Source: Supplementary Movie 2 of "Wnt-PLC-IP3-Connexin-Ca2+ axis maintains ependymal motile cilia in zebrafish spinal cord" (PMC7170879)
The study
Ependymal cells line the central canal of the spinal cord and carry motile cilia. The authors disturb signalling and gap-junction genes in zebrafish embryos and examine these cilia by staining and live imaging.

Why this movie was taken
It is the knockdown half of a pair; Movie 1 is the control. The embryo is Tg(bactin2:Arl13b-GFP), in which Arl13b-GFP (green) localises to the ciliary axoneme; it labels both motile and primary cilia. It was injected at the one-cell stage with a morpholino blocking translation of cx43, which encodes the gap-junction protein Connexin43, and filmed live at 2 days post-fertilization in agarose with a multiphoton microscope. Single panel, dorsal view, anterior to the left. Scale bar 7.5 µm. The printed clock runs from 0 to about 3 min 2 s; the text instead says 2 min, at 6.7 frames per second (the supplement says 67), so the frame interval is uncertain.

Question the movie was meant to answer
How do the GFP-labelled cilia behave over time in a living embryo injected with cx43 morpholino?

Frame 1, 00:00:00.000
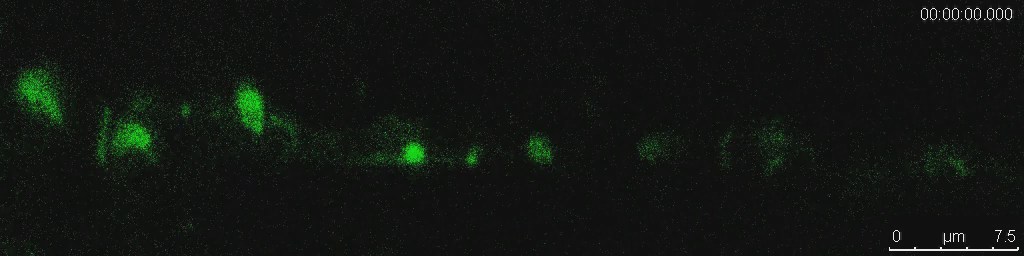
Ependymal cells line the fluid-filled central canal of the spinal cord and extend cilia into its lumen. In zebrafish embryos, motile cilia here are known to beat many times per second, helping to move cerebrospinal fluid. Each beat needs an assembled axoneme and dynein motors that slide its microtubules. Connexin43 forms channels that can join neighbouring cells, passing ions and small signalling molecules, or open to the extracellular space. The morpholino should reduce its production from early development, so the film asks whether cells that developed with less Connexin43 still have cilia that beat.

At this moment, Arl13b-GFP marks a sparse line of ciliary structures along the anterior–posterior axis, presumably following the canal. Near the anterior end, one cilium is resolved as a thin rod about 3 µm long, lying across that axis; most others are compact or diffuse patches. A patch could be a cilium seen end-on, several overlapping cilia, or one smeared by beating during the scan. The wide gaps may mean few or short cilia, but also cilia outside the focal plane. Since the reporter labels motile and primary cilia alike, and one frame cannot show movement, neither beating nor a knockdown defect can be judged yet; the latter also needs the control.

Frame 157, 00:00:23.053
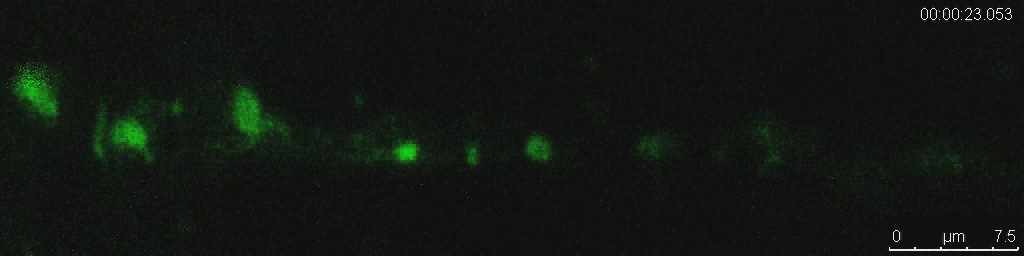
The cilia that can be resolved hold their posture over these 23 seconds, with no sweeping stroke. Arl13b-GFP still marks the anterior axoneme as one thin rod about 3 µm long, with a bow that reaches only about 0.2 µm. In the control movie, filmed at the same frame interval, beating cilia appear as zigzags, loops and fans that change from frame to frame. The rod is therefore probably immotile or moving very little. Reduced Connexin43 could be the cause, but the rod could also be a primary cilium, which would not normally beat.

The compact patches also keep their outlines, and thin extensions from two anterior ones persist. Beating control cilia do not average into stable blurs at this scan rate, so wide strokes hidden inside the patches are unlikely, though very small movements could be missed. Most structures share an anterior drift of about 0.2–0.4 µm, more like tissue or stage movement than beating. Signal falls by about a tenth in one anterior patch and one bright mid-canal spot, and slightly more at the posterior end, while neighbouring patches stay equally bright. Bleaching should dim them all, so a slow change of focus is more likely.

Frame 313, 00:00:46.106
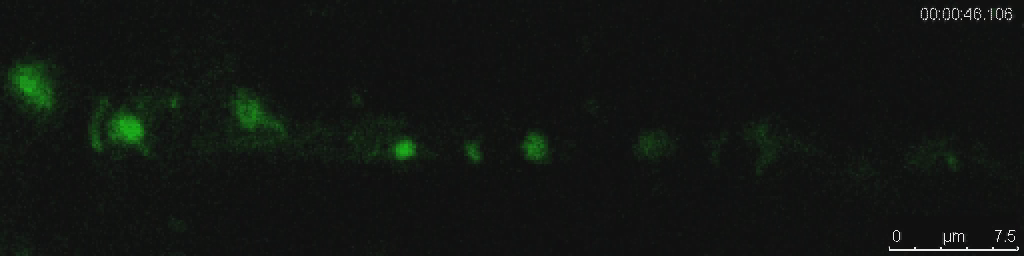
The resolved cilia still do not beat. The anterior axoneme stays a single thin rod of about 3 µm beside the same compact patch, while its bow grows from about 0.2 to 0.3 µm. This bend builds over many seconds, whereas motile cilia in the zebrafish central canal are reported to beat at roughly 30–40 Hz (PMC6989091). It is more likely passive bending in the canal fluid, tissue movement or a slight change of focal plane. Still, the rod could be a primary cilium, so its stillness cannot yet be attributed to Connexin43 loss.

The neighbouring patches keep their places and outlines. The exception is one anterior patch, which loses about a quarter of its signal as its thin posterior extension becomes straighter and clearer, as expected if focus shifts along an inclined cilium. Toward the posterior end, arched and branched axonemes hold their shapes and dim only slightly. The patch beside the rod does not dim at all, which again favours slow focal drift over bleaching. The arched axonemes matter for motility too: a curved cilium that keeps the same curve for tens of seconds is not carrying a travelling bend.

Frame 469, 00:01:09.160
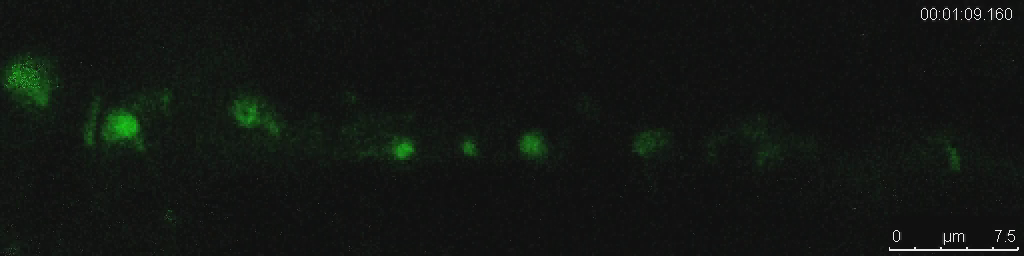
The resolved cilia still show no sweeping beat after more than a minute. The anterior axoneme keeps a near-constant length and a bow of about 0.3 µm until about 1:03, then straightens over the next six seconds. The bend is therefore small, slow and reversible. Passive flexing in canal fluid or slight tilting through the focal plane fits better than dynein-driven strokes, though a naturally immotile primary cilium remains possible.

The anterior patch that carries the thin extension now looks hollow, as a ring about 0.8 µm across with its tail still attached. A curled cilium, or a swollen one with Arl13b-GFP at its edge, could look like this. A circling cilium could also trace a ring, but in the control such loops change shape between frames, whereas this one stays complete and in place. Near the posterior end, the straight limb of an arched axoneme, just over 1 µm long, brightens where it stood while the other limb fades; changing focus is likelier than growth or loss. The persisting axonemes show that Connexin43 knockdown has not abolished all cilia.

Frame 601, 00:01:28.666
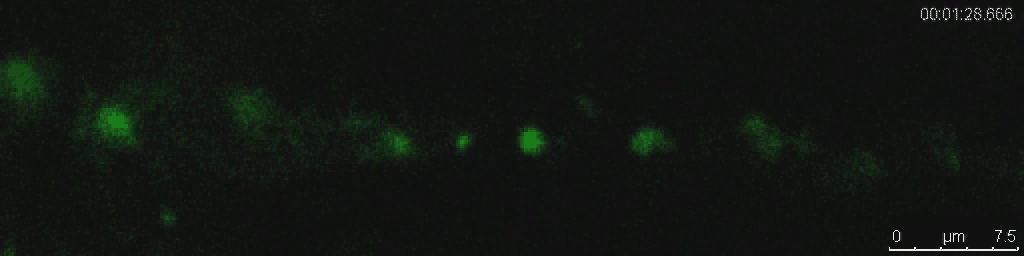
The resolved cilia still show no sweeping stroke, and late in this interval most of the ciliary line changes optical section. Arl13b-GFP marks the anterior axoneme as the same thin, nearly straight rod until about 1:27, adding some 18 seconds of near-stillness; by 1:28.7 it can no longer be resolved. Resorption or a burst of beating is unlikely, because neighbouring anterior patches and the short posterior axoneme blur at the same time, while several mid-canal and posterior patches sharpen or brighten and small spots become clearer off the main line. Such a coordinated change best fits a shift or tilt of the embryo relative to the focal plane, either a small body movement or refocusing.

Several compact patches persist through this shift, so they probably extend in depth, as cilia pointing toward the viewer or overlapping cilia would. They kept their outlines from scan to scan until the shift, unlike the beating cilia of the control, so large strokes within them are unlikely. The most informative axoneme for judging motility is now out of view.

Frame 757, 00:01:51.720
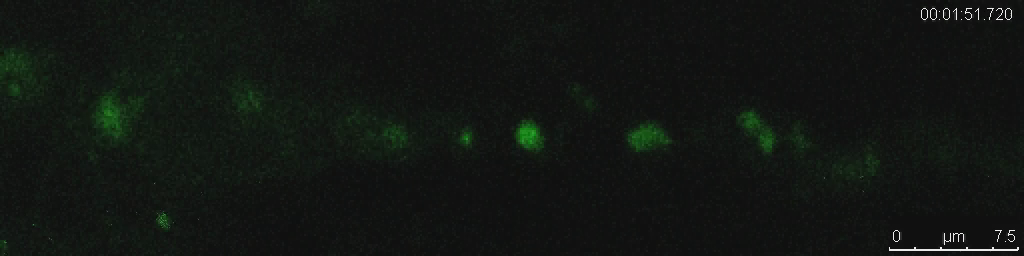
The cilia now in focus also hold their pose, extending the evidence against sweeping beats beyond the anterior rod. Within about four seconds of the focal shift, Arl13b-GFP resolves an oblique, rod-like structure nearly 3 µm long in the posterior canal, joined by a faint bridge to a small forked neighbour. Both keep nearly the same shape for the next 19 seconds, where the control's beating cilia change shape every frame. The oblique structure is therefore probably immotile or moving only slightly. It could still be a primary cilium, or two closely placed cilia, since its signal is uneven along its length. Mid-canal, a small spot, a round patch and a broader patch also stay anchored and keep their outlines.

At the anterior end, cells themselves now come into view. Very faint signal traces rounded to polygonal outlines about 4 µm across around and beside the anterior patches, probably the membranes of cells bordering the canal. The focal plane there has apparently moved from the ciliary layer into the cell layer. This explains why the anterior patches and the posterior-most axoneme dim while mid-canal cilia stay distinct, without any cilium being lost. A short rod off the canal line lies beside these outlines, so it may be a neighbouring cell's primary cilium.

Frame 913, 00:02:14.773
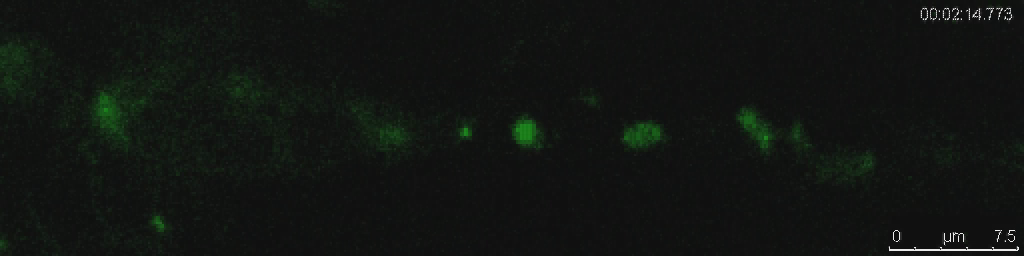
The resolved cilia still hold their pose. Arl13b-GFP shows the oblique posterior axoneme at nearly the same angle and length, so this structure has now gone more than 40 seconds without a sweeping stroke, and its forked neighbour is equally fixed. The clock gives about 6.8 frames per second, so a cilium beating at 10 Hz or more would pass through at least one full stroke per frame. The control shows what that looks like: its cilia are drawn as zigzags and loops within single scans. A rod that stays this constant is probably immotile or barely moving, though it could still be a primary cilium.

The mid-canal spot and patches also stay anchored. Canal structures drift together anteriorly by about 0.1–0.2 µm, and the off-line rod by nearly 0.3 µm, which points to tissue or stage movement rather than ciliary force. The anterior patch's faint tail brightens and dims partly over seconds, with no rhythm that can be followed, as drift through focus in a dim structure could produce. The control makes wide beating there unlikely, while movement too small to resolve remains possible.

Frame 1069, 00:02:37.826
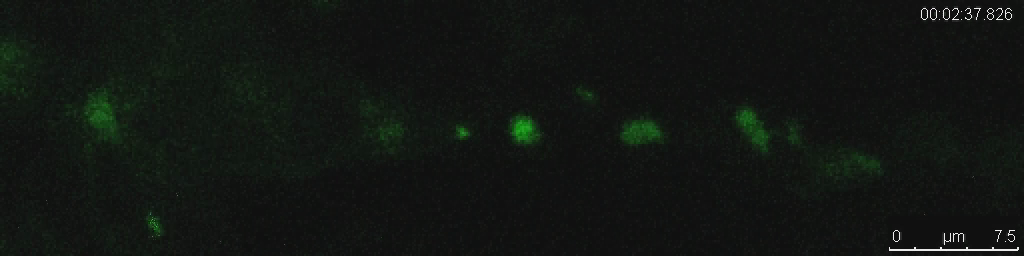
The resolved cilia still do not sweep. Arl13b-GFP shows the oblique posterior axoneme at almost the same angle and length, extending its record of near-stillness to just over a minute. A dynein-driven cilium that paused only briefly should have shown another pose by now, so lasting immotility or very weak movement is more likely than a short rest. A primary cilium would look the same.

The mid-canal spot and two patches stay anchored, apart from a further anterior drift of about 0.1–0.2 µm, probably tissue or stage movement. Three dim structures change slowly. Beside the canal line, a faint structure fluctuates in brightness and ends as a short oblique streak. Posterior to the oblique axoneme, a diffuse patch with a brighter spot becomes a streak along the canal. The anterior patch grows more diffuse, and its tail varies mainly over several seconds. Changes this slow fit tilting or drifting through focus rather than beating, which in the control alters shape within a fraction of a second. Cilia therefore persist in this knockdown embryo without the strokes seen in the control embryo.

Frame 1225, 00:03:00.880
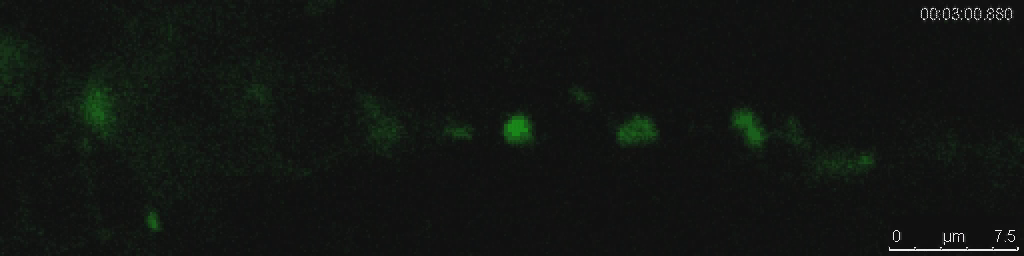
The resolved cilia still show no sweeping stroke as the film nears its end. Arl13b-GFP marks the oblique posterior axoneme at nearly the same angle, only slightly shorter at about 2.4 µm, so its record of near-stillness reaches almost a minute and a half. Lasting immotility or very weak movement remains likeliest, though a primary cilium would look the same.

The clearest change is mid-canal: from about 2:48, the small spot dims to about half its peak brightness and lengthens into a streak about 1.4 µm long lying along the canal. One slow change over some 12 seconds, without reversal, is unlike beating. It is more likely a cilium first seen nearly end-on that tilts, or whose shaft enters the focal plane, as the canal structures drift anteriorly by about 0.3 µm. This supports reading some spots as cilia pointing through the optical section. The anterior patch's tail still varies mainly over seconds without a clear rhythm, and only very small movement could be hidden there.

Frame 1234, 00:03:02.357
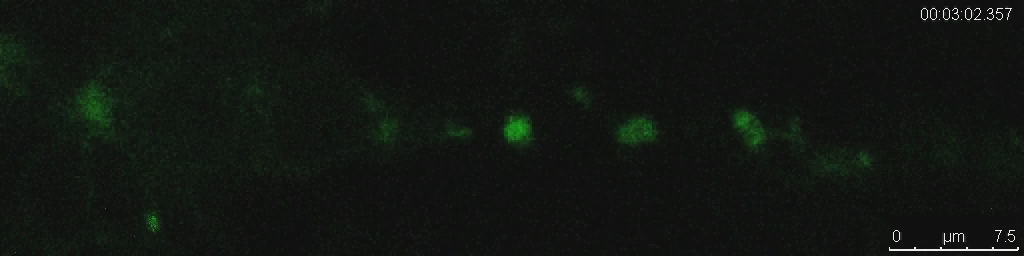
The resolved cilia stay still through the final 1.5 seconds, so the film closes without a visible sweeping stroke. Arl13b-GFP shows the oblique posterior axoneme at the same angle; its signal remains uneven, so it could still be two adjacent cilia. The mid-canal streak also holds its new orientation along the canal. A beating cilium would not be expected to settle there, which supports a tilt or change of focus. The dim anterior patch varies in outline no more than it has over the last 50 seconds, as expected for a faint, defocused structure.

Overall, cilia persist in this cx43 morpholino embryo, and those that can be resolved are probably immotile or barely moving. In the control embryo, many long cilia beat throughout the film, and their shapes change from one frame to the next. The contrast suggests that Connexin43 is needed for normal ciliary motility, and perhaps for cilia of normal number or length, since cilia here look sparser and shorter. One embryo of each kind cannot prove this. How its channels would support beating, perhaps by passing ions or signalling molecules, is not shown here.

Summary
Ependymal cells extend cilia into the spinal canal, where motile cilia are known to beat through dynein-driven microtubule sliding, at roughly 30–40 Hz in younger zebrafish embryos (PMC6989091), and help move cerebrospinal fluid. In this cx43 morpholino embryo, Arl13b-GFP shows that cilia are still present, in a sparse line presumably following the canal. From 0:00 to about 1:27, an anterior axoneme roughly 3 µm long stays a single rod, bowing slowly by about 0.3 µm and straightening again without a sweeping stroke. Around 1:27–1:30, it leaves view as structures along the line change sharpness together, most likely because the embryo or focal plane shifts; faint cell outlines then appear around the anterior patches. From about 1:33 to the end, an oblique posterior structure, one cilium or two adjacent ones, keeps nearly the same pose. Round mid-canal patches stay anchored while most structures drift slowly anteriorly. From about 2:48, a small mid-canal spot becomes a streak, probably by tilting or entering focus. The resolved cilia are therefore probably immotile or barely moving, and large strokes inside the patches are also unlikely.

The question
The GFP-labelled cilia persist and hold their pose, with only slow bending, drift and focal change. The anterior rod at 0:00 and 0:46 and the oblique posterior structure at 1:51, 2:37 and 3:02 show this best. The control, filmed at the same frame interval, shows that beating would have been visible: many longer cilia appear as zigzags, loops and fans that change from frame to frame for two minutes. Lasting immotility or very weak movement is thus the likeliest reading here, in the patches as well as the rods, and Connexin43 loss is its likeliest cause. Limits remain. Arl13b-GFP does not separate motile from primary cilia, very small movements could be missed, the two films may not sample the same depth, and each shows one embryo. Cilia here also look sparser and shorter, so Connexin43 may affect cilium formation or maintenance as well as beating. In frog embryos, its depletion malforms motile cilia (PMC9448326).

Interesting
First, one anterior patch with a thin tail looks hollow from about 0:48 to 1:10, a ring about 0.8 µm across, and other patches are 1.2–2.2 µm across, wider than the anterior rod. A fast-circling cilium is unlikely, because such loops change between frames in the control. Curled, swollen or grouped cilia are more likely, with moderate confidence. Super-resolution or electron microscopy of axonemes and membranes would separate these.

Second, the companion calcium films suggest a mechanism. Calcium signal varies strongly in many ependymal cells of the control but mainly in one or two in the cx43 morpholino embryo. Reduced calcium signalling between cells might leave cilia without support for beating; confidence is low, as these are single, different embryos. Imaging calcium and cilia together, then restoring calcium release, would test it.

Third, small Arl13b-GFP structures lie off the main line. One, about 1 µm long and 5–6 µm away, sits beside faint cell outlines and may be a neighbouring cell's primary cilium, with moderate confidence. Cell-membrane and motile-dynein markers would identify it and provide a non-motile reference in the same embryo.

